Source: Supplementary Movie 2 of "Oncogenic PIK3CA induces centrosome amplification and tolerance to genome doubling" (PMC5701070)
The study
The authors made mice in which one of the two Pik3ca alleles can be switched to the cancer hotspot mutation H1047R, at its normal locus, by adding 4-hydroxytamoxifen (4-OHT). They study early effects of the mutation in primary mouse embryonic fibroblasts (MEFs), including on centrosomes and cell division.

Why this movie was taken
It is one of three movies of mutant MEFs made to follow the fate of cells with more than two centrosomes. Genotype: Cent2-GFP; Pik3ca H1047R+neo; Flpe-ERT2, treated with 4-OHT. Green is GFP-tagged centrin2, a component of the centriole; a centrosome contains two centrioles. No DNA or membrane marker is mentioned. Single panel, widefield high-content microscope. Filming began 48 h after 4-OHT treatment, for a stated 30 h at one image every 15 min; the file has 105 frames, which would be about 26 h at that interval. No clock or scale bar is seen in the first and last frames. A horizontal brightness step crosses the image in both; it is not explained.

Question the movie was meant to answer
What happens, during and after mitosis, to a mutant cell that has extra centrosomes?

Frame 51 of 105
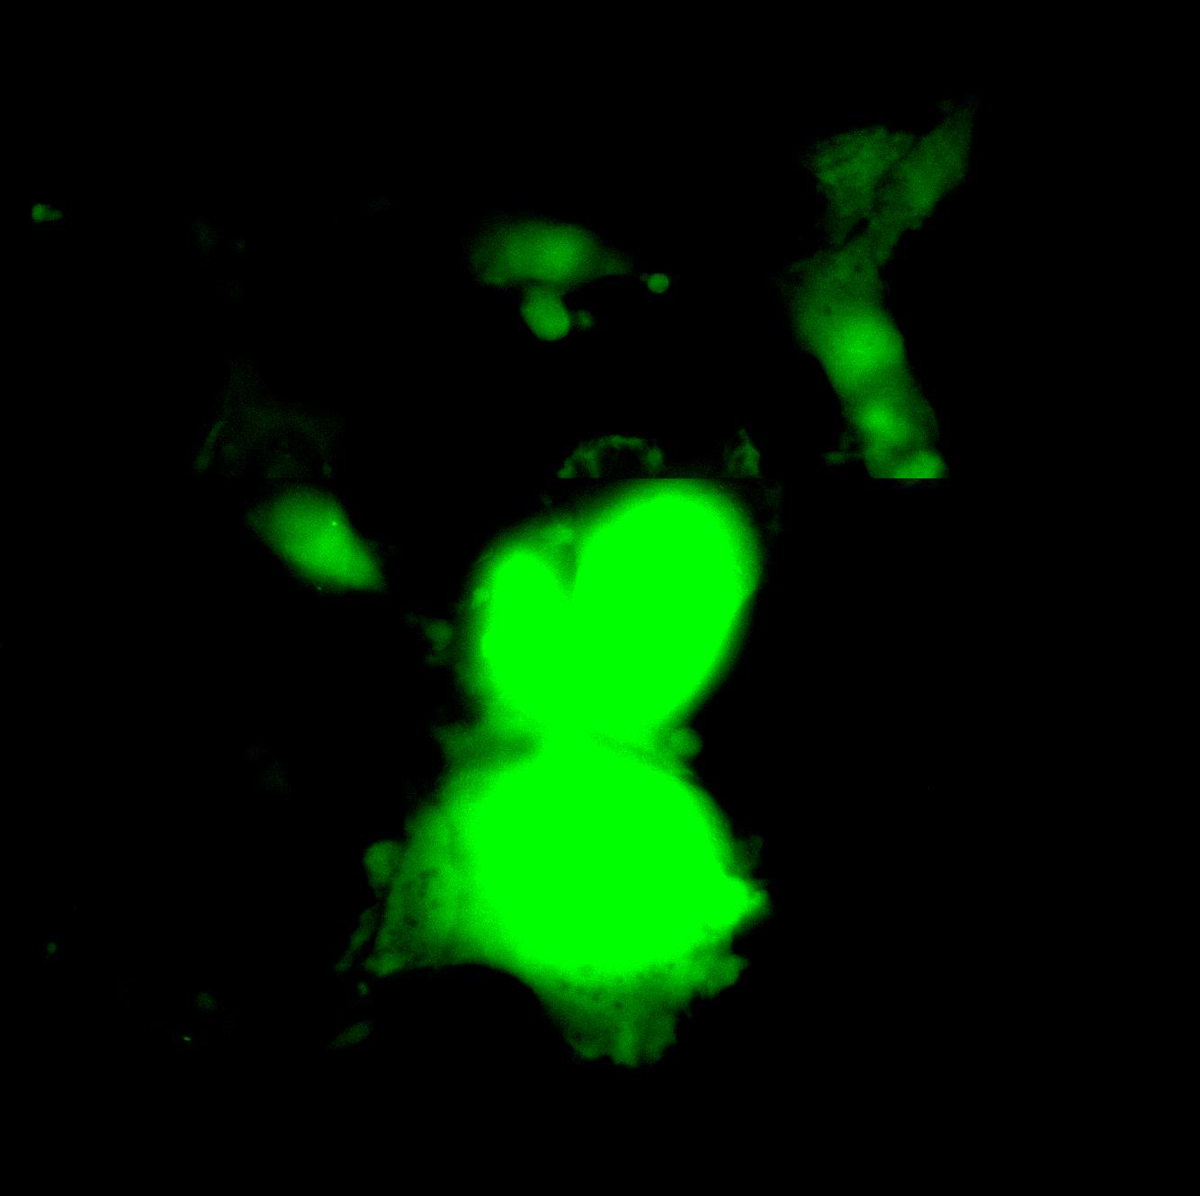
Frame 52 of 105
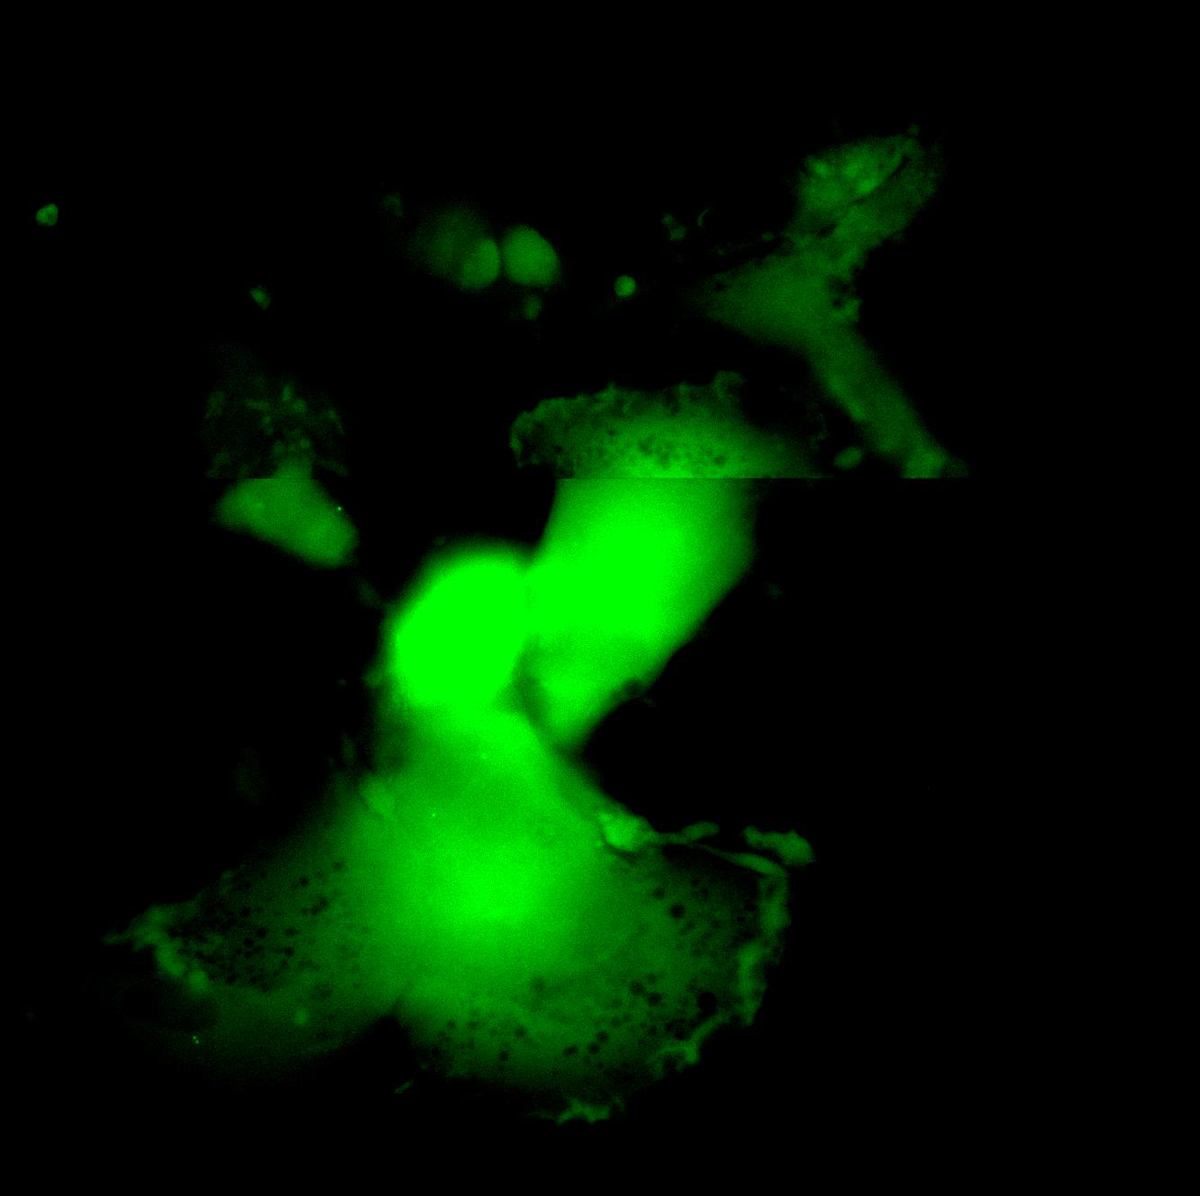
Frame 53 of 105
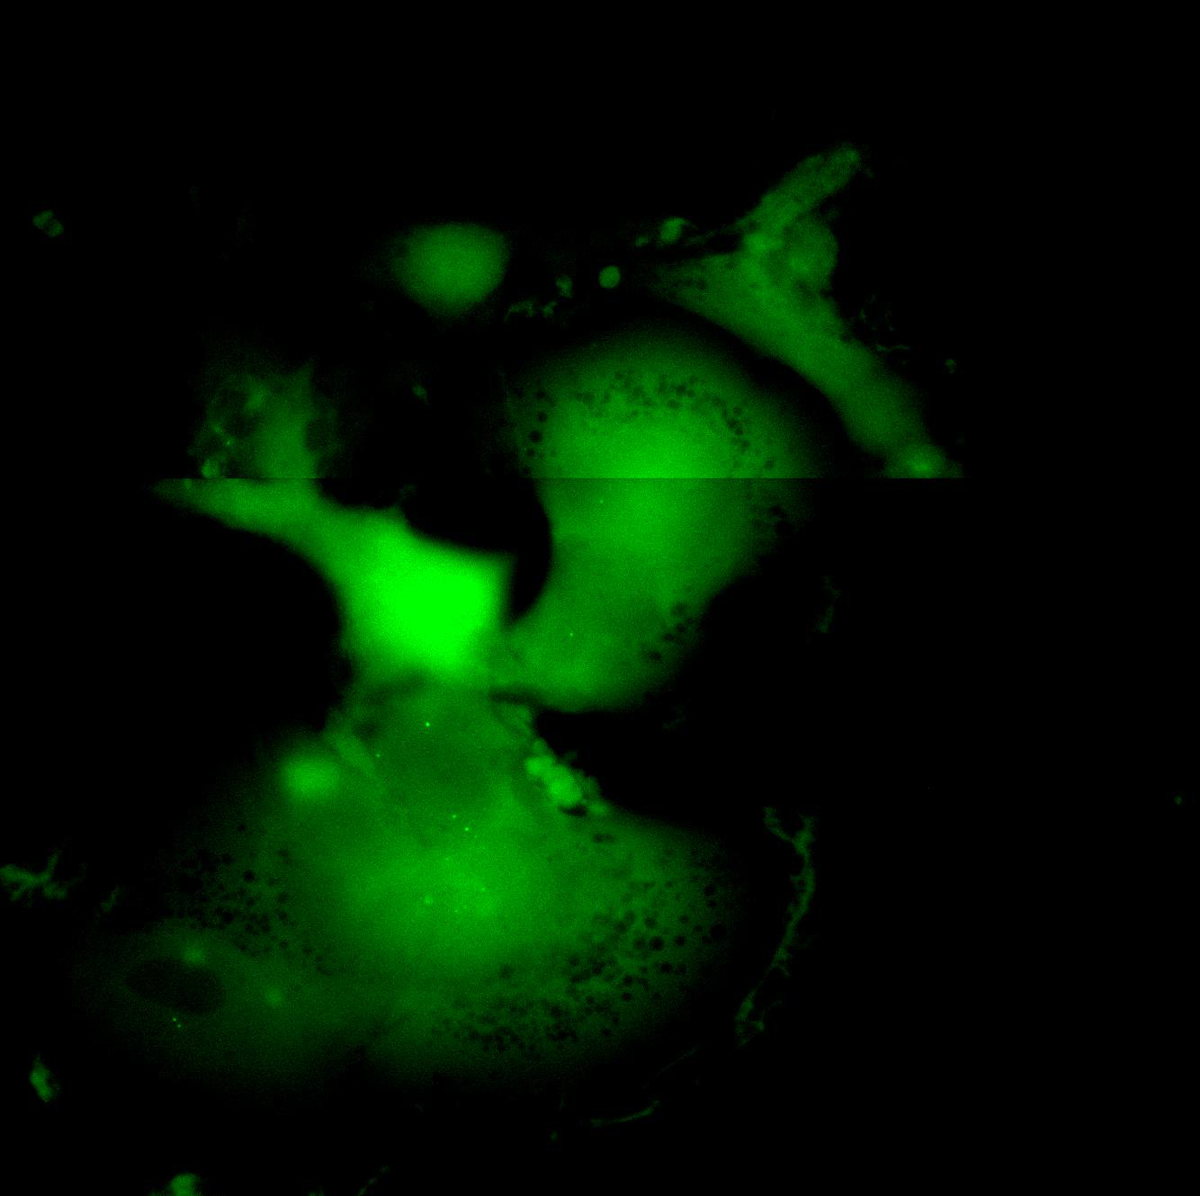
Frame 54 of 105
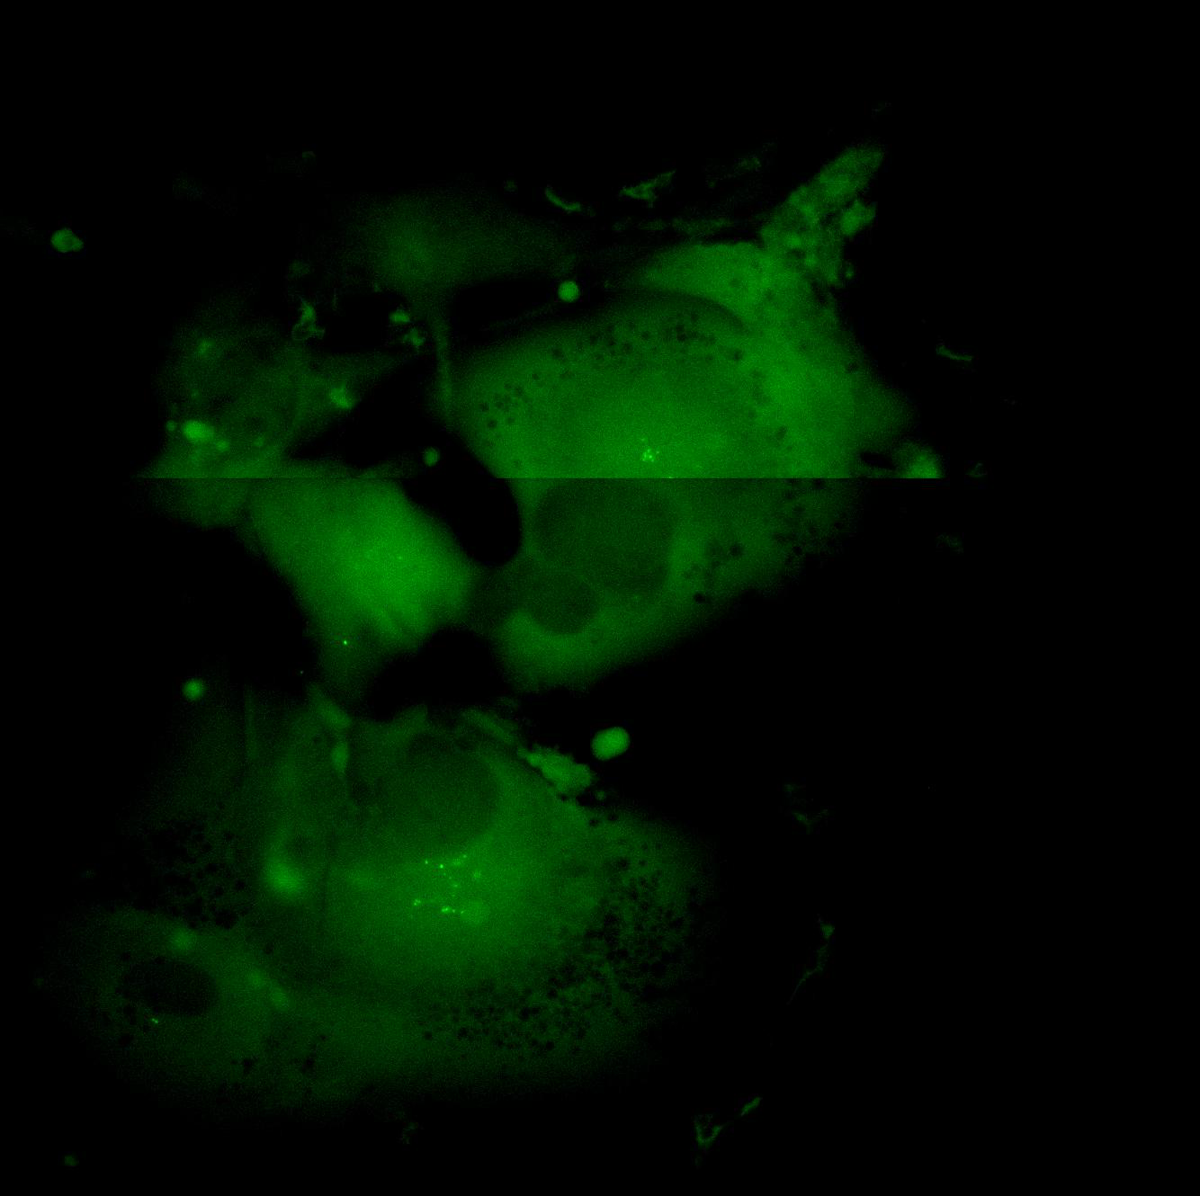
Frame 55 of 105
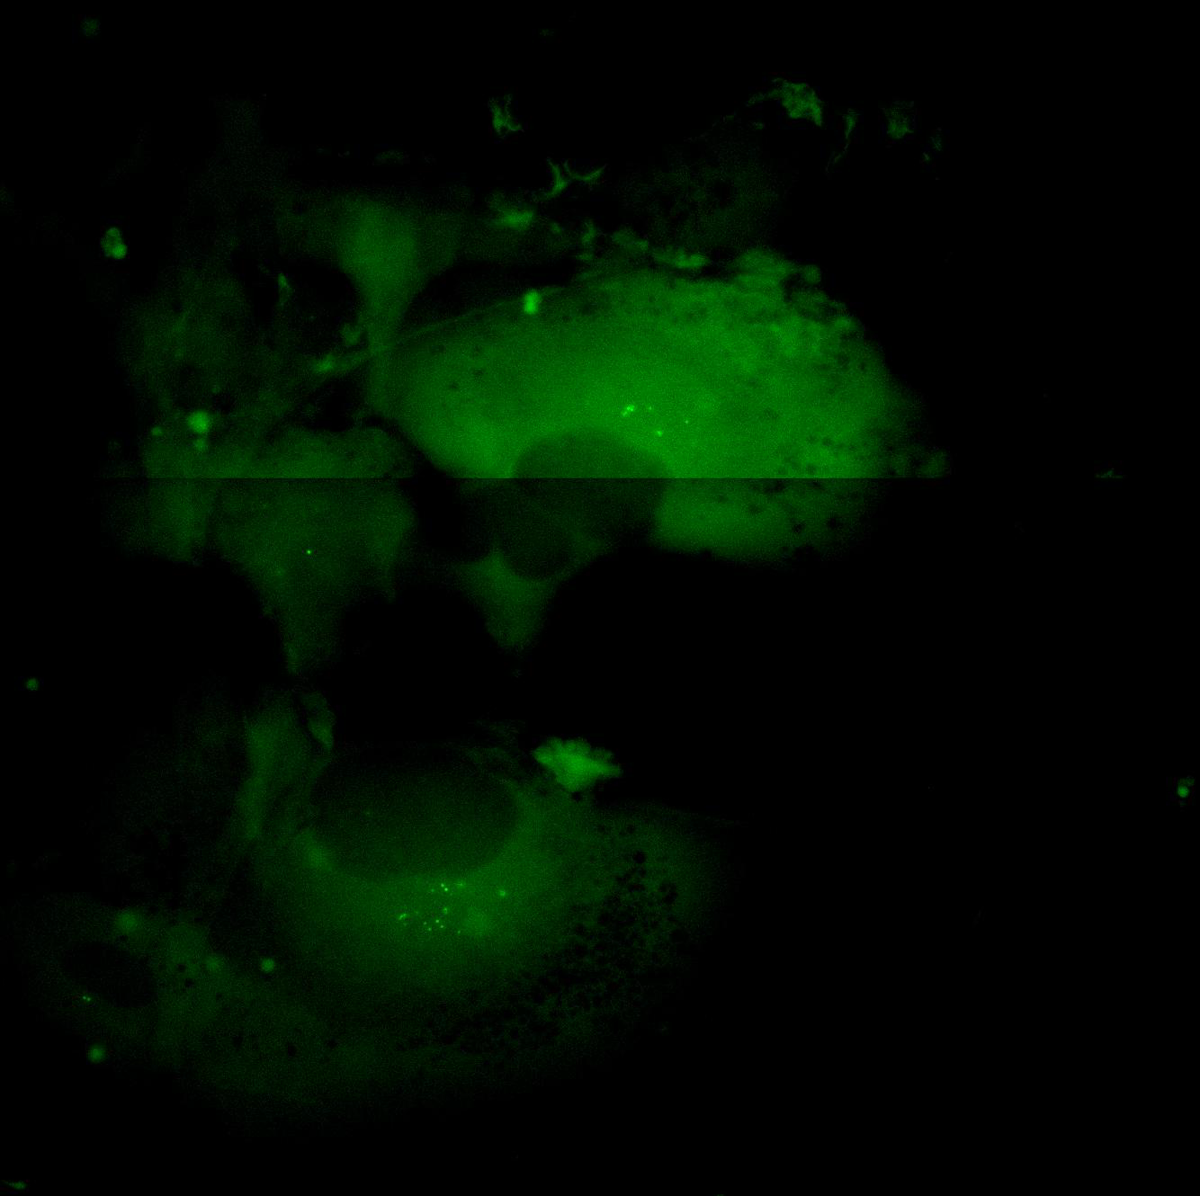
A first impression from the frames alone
A furrow may have cut off a nucleus-free body while two chromosome masses stayed in one daughter. Seen: three lobes form at frames 51-53. Nuclei then re-form as one in the lower daughter and at least two GFP-poor bodies in the upper, while the small body shows no clear nucleus even when thin, only a centrin2 dot. So the number of lobes roughly matches the number of nuclei, but the nuclei are not one per lobe. Inference: one furrow may have formed between asters with no chromosomes between them (a Rappaport-type furrow), or around a free extra centrosome, while the furrow between two real chromosome masses failed. That would be a route from extra centrosomes to a binucleate cell plus a cytoplast, different from a simple three-way split. Alternatives: the lobe is a large bleb or re-filled tether, or a nucleus is hidden by overlap or the dark band.

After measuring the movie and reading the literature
Dividing cell forms a third, possibly nucleus-free piece
In one filmed mutant mouse cell with many extra centrioles, division gave a lower piece with one nucleus, an upper piece with at least two, and a small third piece in which no nucleus could be made out, although a faint one cannot be ruled out.

First, what could not be settled. Whether the third piece lacks a nucleus is untested: there is no DNA label, and the best substitute in the GFP channel was inconclusive. A search for nucleus-like holes scored the small body 0.219 at frame 55, between known nuclei (0.101 to 0.306) and nucleus-free cytoplasm (-0.017 and 0.169). Strong holes planted in it were recovered at 0.258 to 0.513, but weak ones were missed. The highest-scoring spots lie on the brightness step and do not look like round nuclei, so a strong central nucleus is unlikely and a faint one remains possible.

What is seen is one division. The cell enters mitosis with 13 to 19 centrin2 spots, rounds until it saturates the detector, and at frame 51 appears as a lower mass and two upper lobes. By frame 53 the smaller lobe is a separate bright body with dips toward both neighbours. It can be followed to frames 55-56, then enters a region where faint cytoplasm is clipped to black, so its fate is unknown. The lower daughter has one nucleus. The upper has a large nucleus and a smaller bilobed one, and still has at least two much later.

Two details bear on mechanism. At frame 54 a GFP-poor patch fills the neck between the small body and the upper daughter, next to the upper daughter's second nucleus. If it is chromatin, the furrow there was not chromosome-free, which counts against a Rappaport-type furrow; it may equally be thin cytoplasm. And the body contains a bright dot plus weaker ones, not clearly a single dot, though overlapped neighbours could own some.

I favour a multipolar-type division with incomplete partition (about 40%), ahead of a hidden nucleus (25%), a pinched-off tether or bleb (15%) and a Rappaport-type furrow (12%). Pole number, furrow regression and any role of the extra centrioles or the mutation are inference.

The event is absent from both comparable movies. The paper presents these films as efficient mitosis, with outcomes plotted only as passing or failing; its Methods passages give no rule for a three-lobed division. Binucleated cells are common in these cultures in both genotypes. Uneven multipolar division is well known, the nearest opened paper being PMC2289843. This is one unproven case, useful mainly as a caution that this movie is not a simple two-way division.

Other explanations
1. Nucleus hidden in the small body, that is, a three-way split with one multinucleate daughter: about 25%. FOR: hole score overlaps that of known nuclei, weak planted holes are missed, overlap with neighbours, clipping. AGAINST: no round outline by eye at frames 55-56.
2. Large bleb or refilled retraction fibre pinched off: about 15%. FOR: detached tether fragments at frames 51-53, and at frame 53 the body runs into the left tether region. AGAINST: it is a lobe of the dividing cell at frame 51 and later spreads.
3. Rappaport-type furrow between asters without chromosomes, or around a free centrosome: about 12%. FOR: many centrin dots, dot(s) in the body. AGAINST: no microtubules or DNA imaged; a possible nucleus in the neck at frame 54 argues against a chromosome-free furrow; dots may belong to an overlapped cell. Untested.
4. Neighbour cell: about 8%. FOR: neighbours with their own dots at left in frames 48-52. AGAINST: the lobe arises from the mother at frame 51.
Brightness step and saturation: they hide detail but do not create the lobe, most of which lies below the step at frame 53.

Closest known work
Nearest opened: PMC2289843 (passages). Same: multipolar mitoses with uneven chromosome sharing, including daughters with no copy of a scored chromosome (for example 3-1-0 and 2-2-0). Different: cancer and HEK293 cells with DNA labelled; no nucleus-free, centriole-bearing body in the passages read. PMC3208627 (passages): tetraploid MEFs dividing two or three ways depending on p53; no such body in the passages read. PMC6721694 (passages): heat-stressed cancer cells, multipolar divisions and cytokinesis failure, furrow regression after bridges. PMC7349700 and PMC9016623 (not opened, search abstracts): Dictyostelium furrows at spaces free of asters. From memory only, not tested: 1990s vertebrate work on furrows between centrosomes without an intervening spindle (Rieder, Savoian). Left as possibly new: only the combination of a third body with no visible nucleus beside a multinucleate sister, in one primary cell, unproven.

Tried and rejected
Red and blue channels inside saturated lobes: no signal. First nucleus detector: failed its positive controls. Second detector with planted holes: usable only for strong holes; result inconclusive. Additive correction of the step: lower part is clipped, not recoverable. Threshold area of the lower nucleus: leaked into background, discarded. GFP sums as volumes: inconsistent between frames 53 and 54. Following the body past frame 58: not possible.

